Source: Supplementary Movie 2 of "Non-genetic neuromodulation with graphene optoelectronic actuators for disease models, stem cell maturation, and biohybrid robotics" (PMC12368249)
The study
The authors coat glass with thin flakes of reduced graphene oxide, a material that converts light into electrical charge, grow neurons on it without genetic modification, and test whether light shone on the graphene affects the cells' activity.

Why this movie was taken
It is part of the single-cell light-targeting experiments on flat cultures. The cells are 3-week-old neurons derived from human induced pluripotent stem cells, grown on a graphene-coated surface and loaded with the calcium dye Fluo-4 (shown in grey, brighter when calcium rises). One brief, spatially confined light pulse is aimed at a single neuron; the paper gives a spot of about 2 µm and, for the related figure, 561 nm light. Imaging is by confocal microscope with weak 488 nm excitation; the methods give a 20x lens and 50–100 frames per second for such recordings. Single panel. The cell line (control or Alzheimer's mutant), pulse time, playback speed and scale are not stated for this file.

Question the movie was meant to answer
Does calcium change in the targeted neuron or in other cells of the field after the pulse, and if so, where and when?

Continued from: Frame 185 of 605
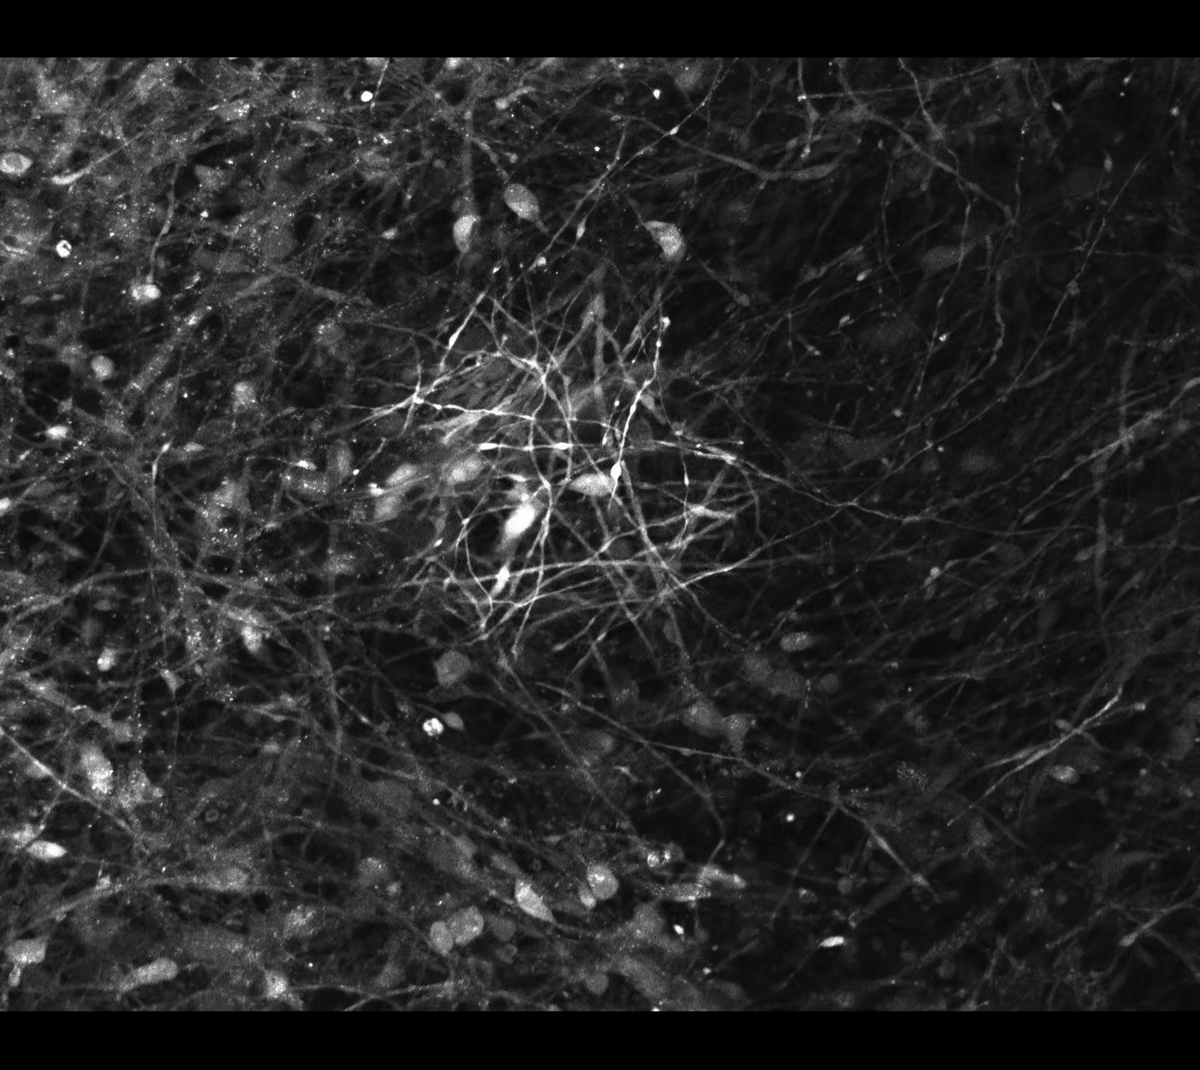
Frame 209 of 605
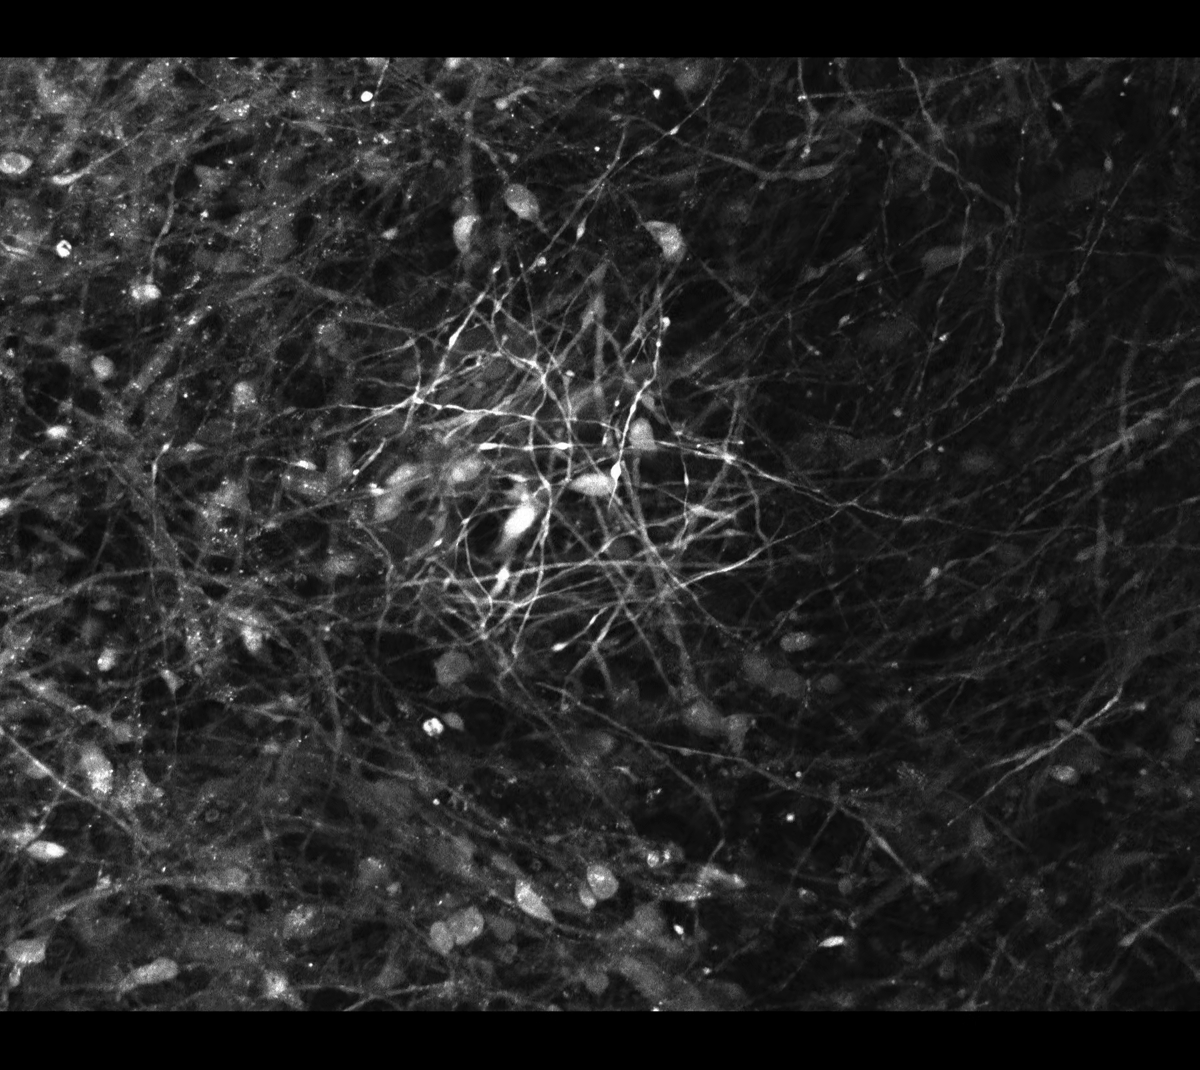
A neuron inside the territory the calcium front had already crossed now responds late, while the front's outward advance slows. Its soma, on the far side of the bright central neurites from the brightest soma, is barely visible at frame 189, emerges by 193–197 and is distinct by 201–209, although neurites passing close to it lit much earlier. Arrival of a diffusing signal therefore does not alone set each cell's timing. The delay may reflect a high threshold, slow receptor-driven store release, or calcium reaching this large compartment from its own dendrites; synaptic recruitment is also possible.

At the rim, fibres still fill distally in several directions, but the edge now gains one soma length in about 40 frames or more, against about 20 frames earlier. Distance from the onset has grown roughly with the square root of time, as expected of a messenger diffusing from one site. The first clearance also shows: the frayed bundle beside the third soma has lost more than a quarter of its rise. The first two somata show no recovery, though the brightest is clipped, which could hide a slow decline. The tapered somata and the round soma beyond the lower rim remain near baseline.

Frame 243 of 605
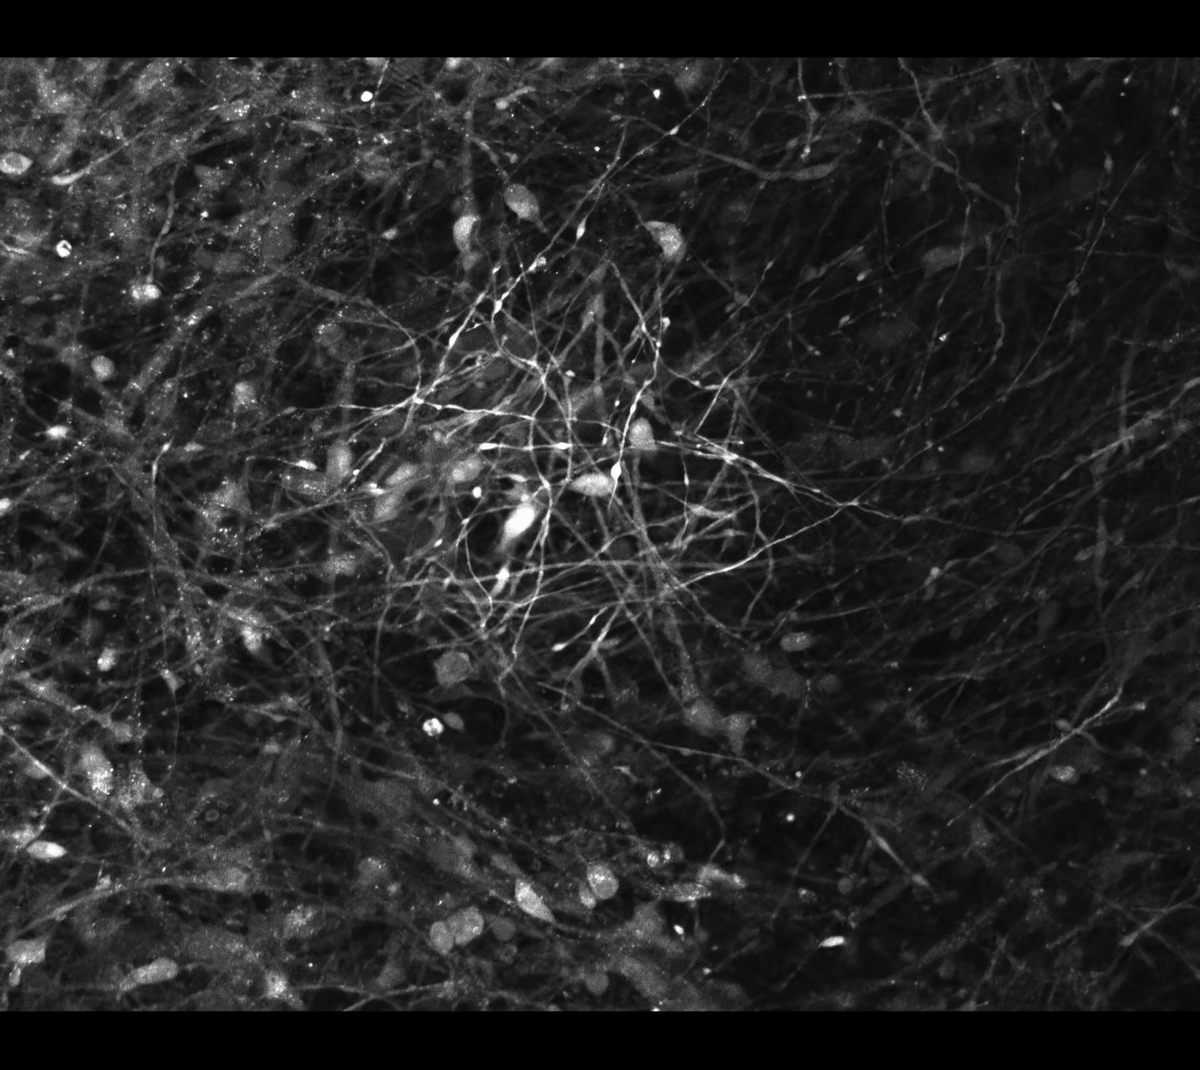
The calcium wave is still creeping outward, now mainly along selected fibres rather than as an even front. On the side opposite the brightest soma, neurites fill distally until they meet at a far crossing point, which is bright by frame 243. The beaded neurite lights further, passing between the tapered somata, and thin oblique fibres near that rim emerge from about frame 226. A soma on the flank beyond the pale pair also becomes distinct. This patchy reach suggests that a weakening extracellular signal now recruits only sensitive processes, or that regenerative calcium release carries it along individual fibres.

Inside the zone, a small round compartment between the brightest and third somata lights abruptly at about frame 232; it sits on a thin process, so it is probably a varicosity, though a membrane bleb is possible. Clearance is gaining in places: the frayed bundle has lost about half its rise, the third soma begins to fade, and several lower central neurites dim slightly. The first two somata, next to the onset, and the late-responding soma stay loaded. The round soma beyond the lower rim may be rising slightly; the tapered somata remain at baseline even with lit fibres beside them.

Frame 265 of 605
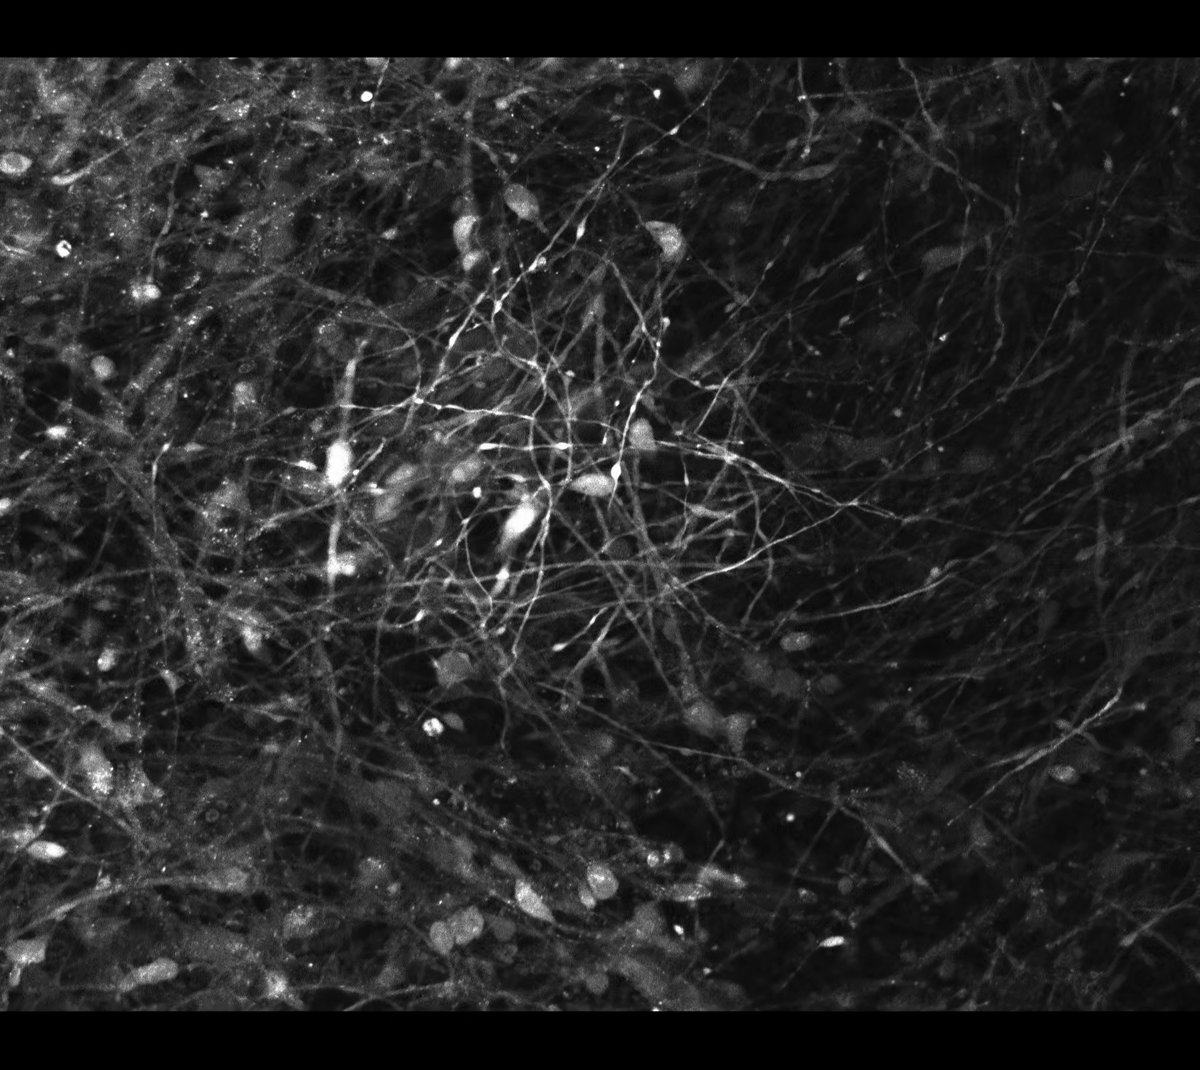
A cell on the flank now makes the interval's strongest response, and its calcium rise travels within the cell. The soma that had only become distinct beyond the pale pair climbs steeply between frames 245 and 255, first at the end bearing its upper process and then at the other. The upper process fills outward by about frame 251; the lower process lights near the soma only at about 257. A swelling farther down starts to rise while that process is still dim, so it may belong to another cell or have been triggered separately. The sequence through the soma and its processes suggests a threshold-like event, probably store release spreading through the cell or sustained channel entry; an action potential alone would fill both processes almost at once. The thick, bipolar shape would also fit a progenitor or glial cell, so its neuronal identity is uncertain.

Elsewhere the front advances selectively: a long fibre beyond the far rim fills steadily away from the zone, and a small round body beside one tapered soma brightens, while the tapered somata stay near baseline. The first two somata stay loaded, but the third soma, the late-responding soma and the swelling below the brightest soma fade slightly, so clearance is gaining there. The round soma beyond the lower rim shows little further rise.

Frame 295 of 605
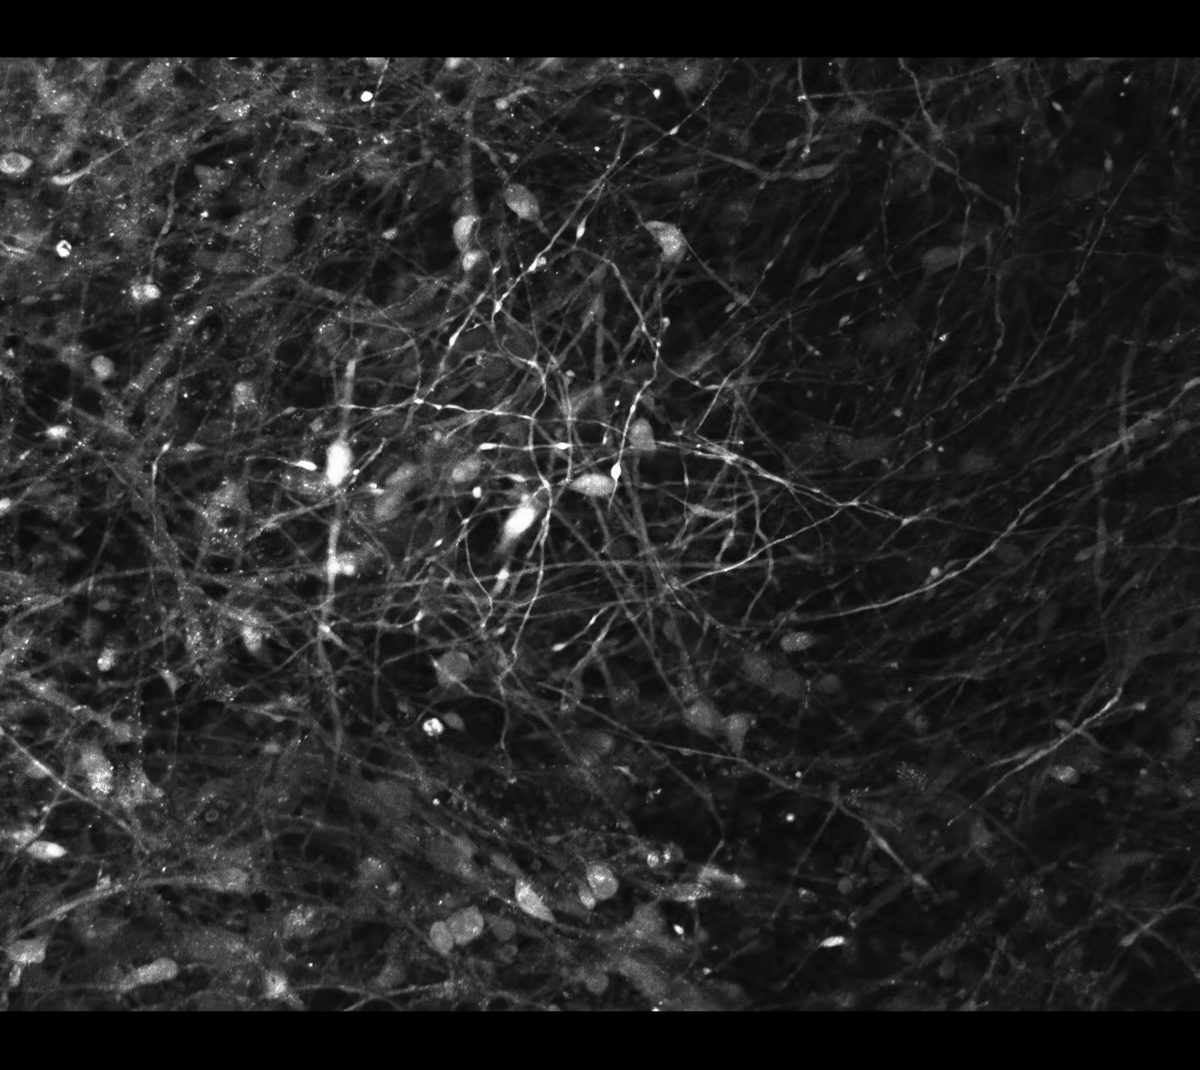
Calcium now advances mainly along single processes rather than as a front. The long fibre beyond the far rim, about half filled at frame 265, keeps filling outward and by about frame 287 has lit a stretch of some five soma lengths; parts of the line beyond it were already bright at rest. Its leading edge moves at a steady pace, about one soma length every 11 frames, several times faster than the rim of the main zone, while its neighbours stay dim. A diffusing messenger slows with distance, so this fibre probably carries its own regenerative signal, such as store release handed from site to site; in simulated dendrites such waves settle to a constant velocity, whereas failing ones slow and stop (PMC6045568). Diffusion may still have triggered it. The gradual filling again argues against a single action potential.

The lower process of the bipolar flank cell fills past the earlier swelling towards a new bright spot, while its upper process fades slightly, as though clearance is beginning there. The late-responding soma has lost about a third of its rise and the lower central swelling keeps dimming, but the first two somata remain loaded. The tapered somata hold baseline; the round soma beyond the lower rim creeps up only slightly.

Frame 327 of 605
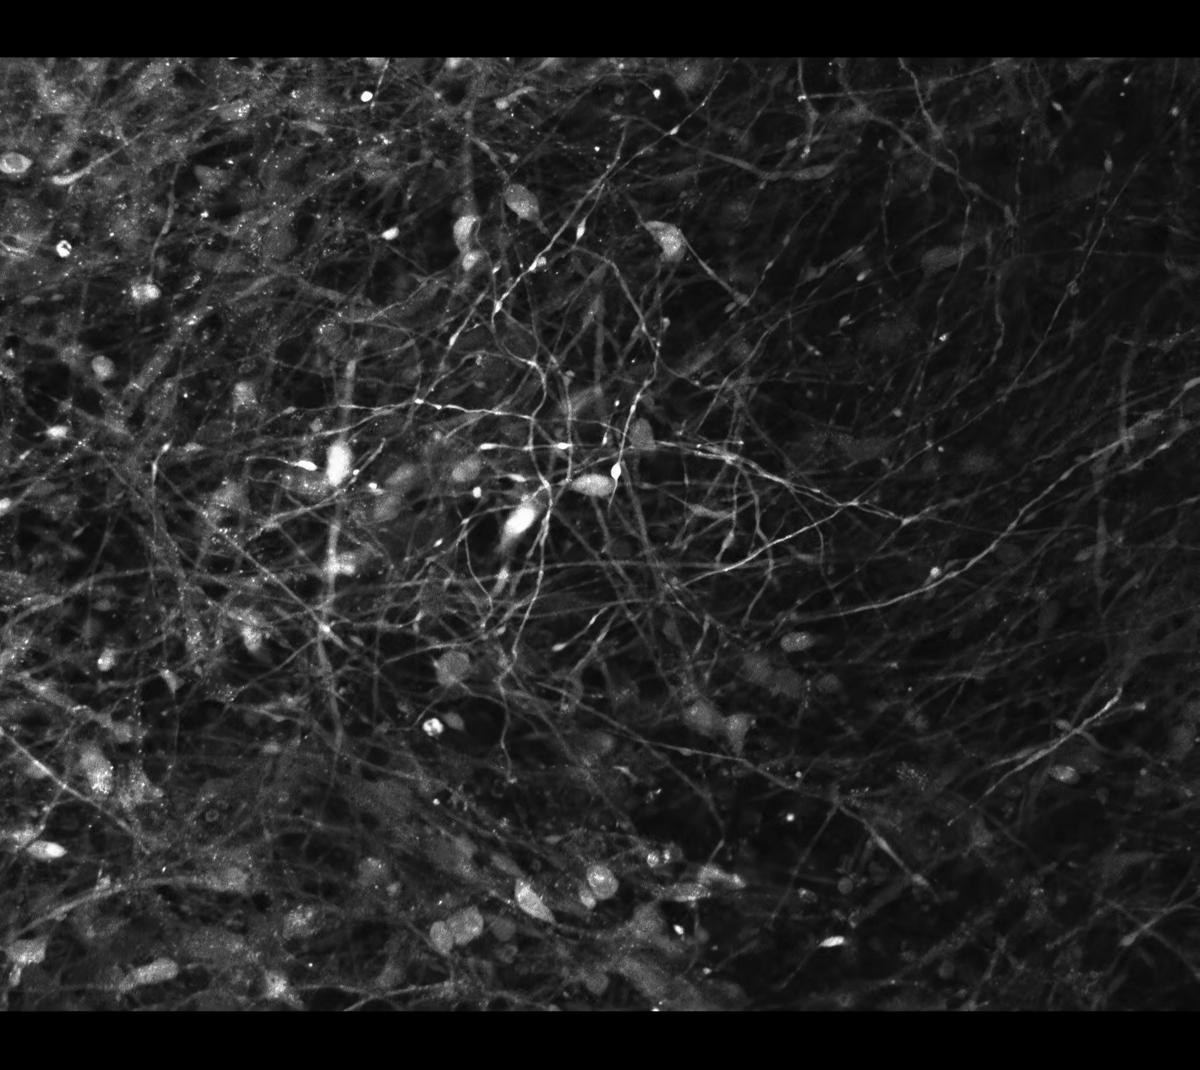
The network is moving from recruitment towards recovery, with calcium clearance outpacing entry or release in much of the centre. The late-responding soma falls to about a third of its rise, and the pale paired somata, the third soma, many central neurites and the bipolar flank cell fade more slowly. Bleaching cannot account for this, because unresponsive parts of the field hardly dim meanwhile. The brightest central soma and the round swelling beside its neighbour stay intense, so recovery differs between compartments. Such prolonged elevation suggests continuing entry or release, or slowed extrusion, rather than a single brief transient.

Recruitment continues at the edge. A small bright body on the flank side of the tapered somata, steady until now, rises abruptly between about frames 317 and 327, so it is a living compartment rather than trapped dye. Beyond the long distant fibre, which stays lit without further advance, one varicosity on a neighbouring fibre brightens from about frame 301. Thin oblique fibres beyond the bipolar cell become more distinct, and several meet at the bright spot on its lower process, so that spot may be a crossing. A process leaving one tapered soma also becomes clearer, though its soma changes little. Residual transmitter or local regenerative release could drive these late rises.

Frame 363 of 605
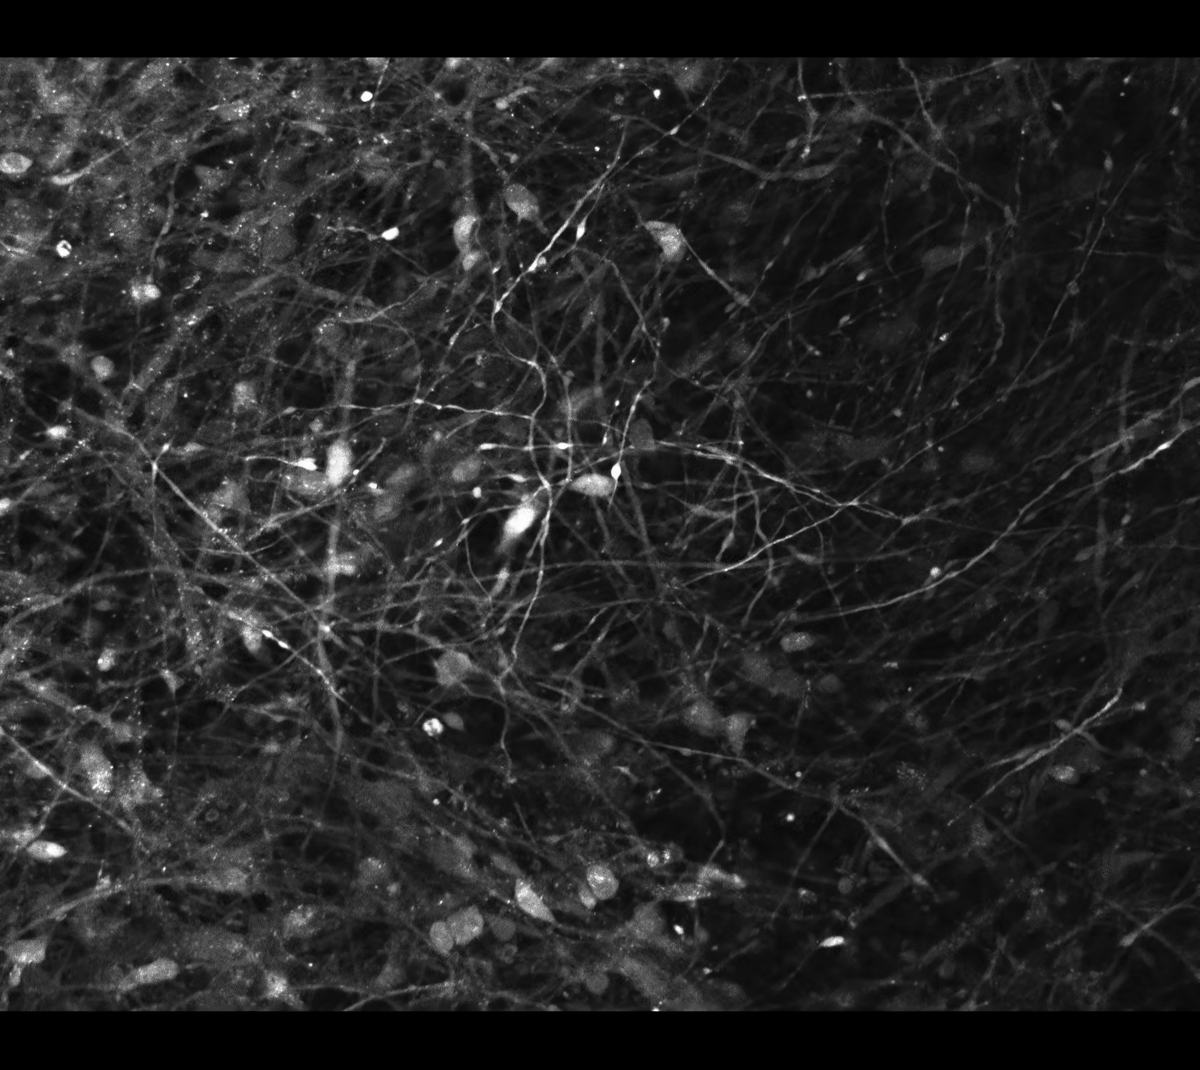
Fresh calcium rises are still igniting in individual fibres at the rim while the cells recruited earlier recover. Beyond the fading bipolar flank cell, a long oblique fibre brightens along much of its length by frame 345. A roughly parallel one then lights at a short stretch around frame 351 and fills towards and past the bipolar cell's lower process by 363. A faint soma touching the bipolar soma begins to climb as well. On the far side, the fibre next to the distant long one brightens from its varicosity back towards the responsive zone and is intense along a whole stretch by about frame 345. The small body near the tapered somata reaches its peak, with a process leaving it now lit.

Because neighbouring fibres stay dim, and the far stretch fills towards the zone rather than away from it, a uniformly diffusing transmitter is unlikely to act alone. Probably each fibre carries its own regenerative release or sustained channel entry, perhaps started at a contact; unrelated spontaneous activity is possible. The late-responding soma is almost back to baseline and the third soma about halfway, so these cells clear their load. The brightest central soma remains loaded. The round soma beyond the lower rim climbs slowly, and the tapered somata still show no clear rise.

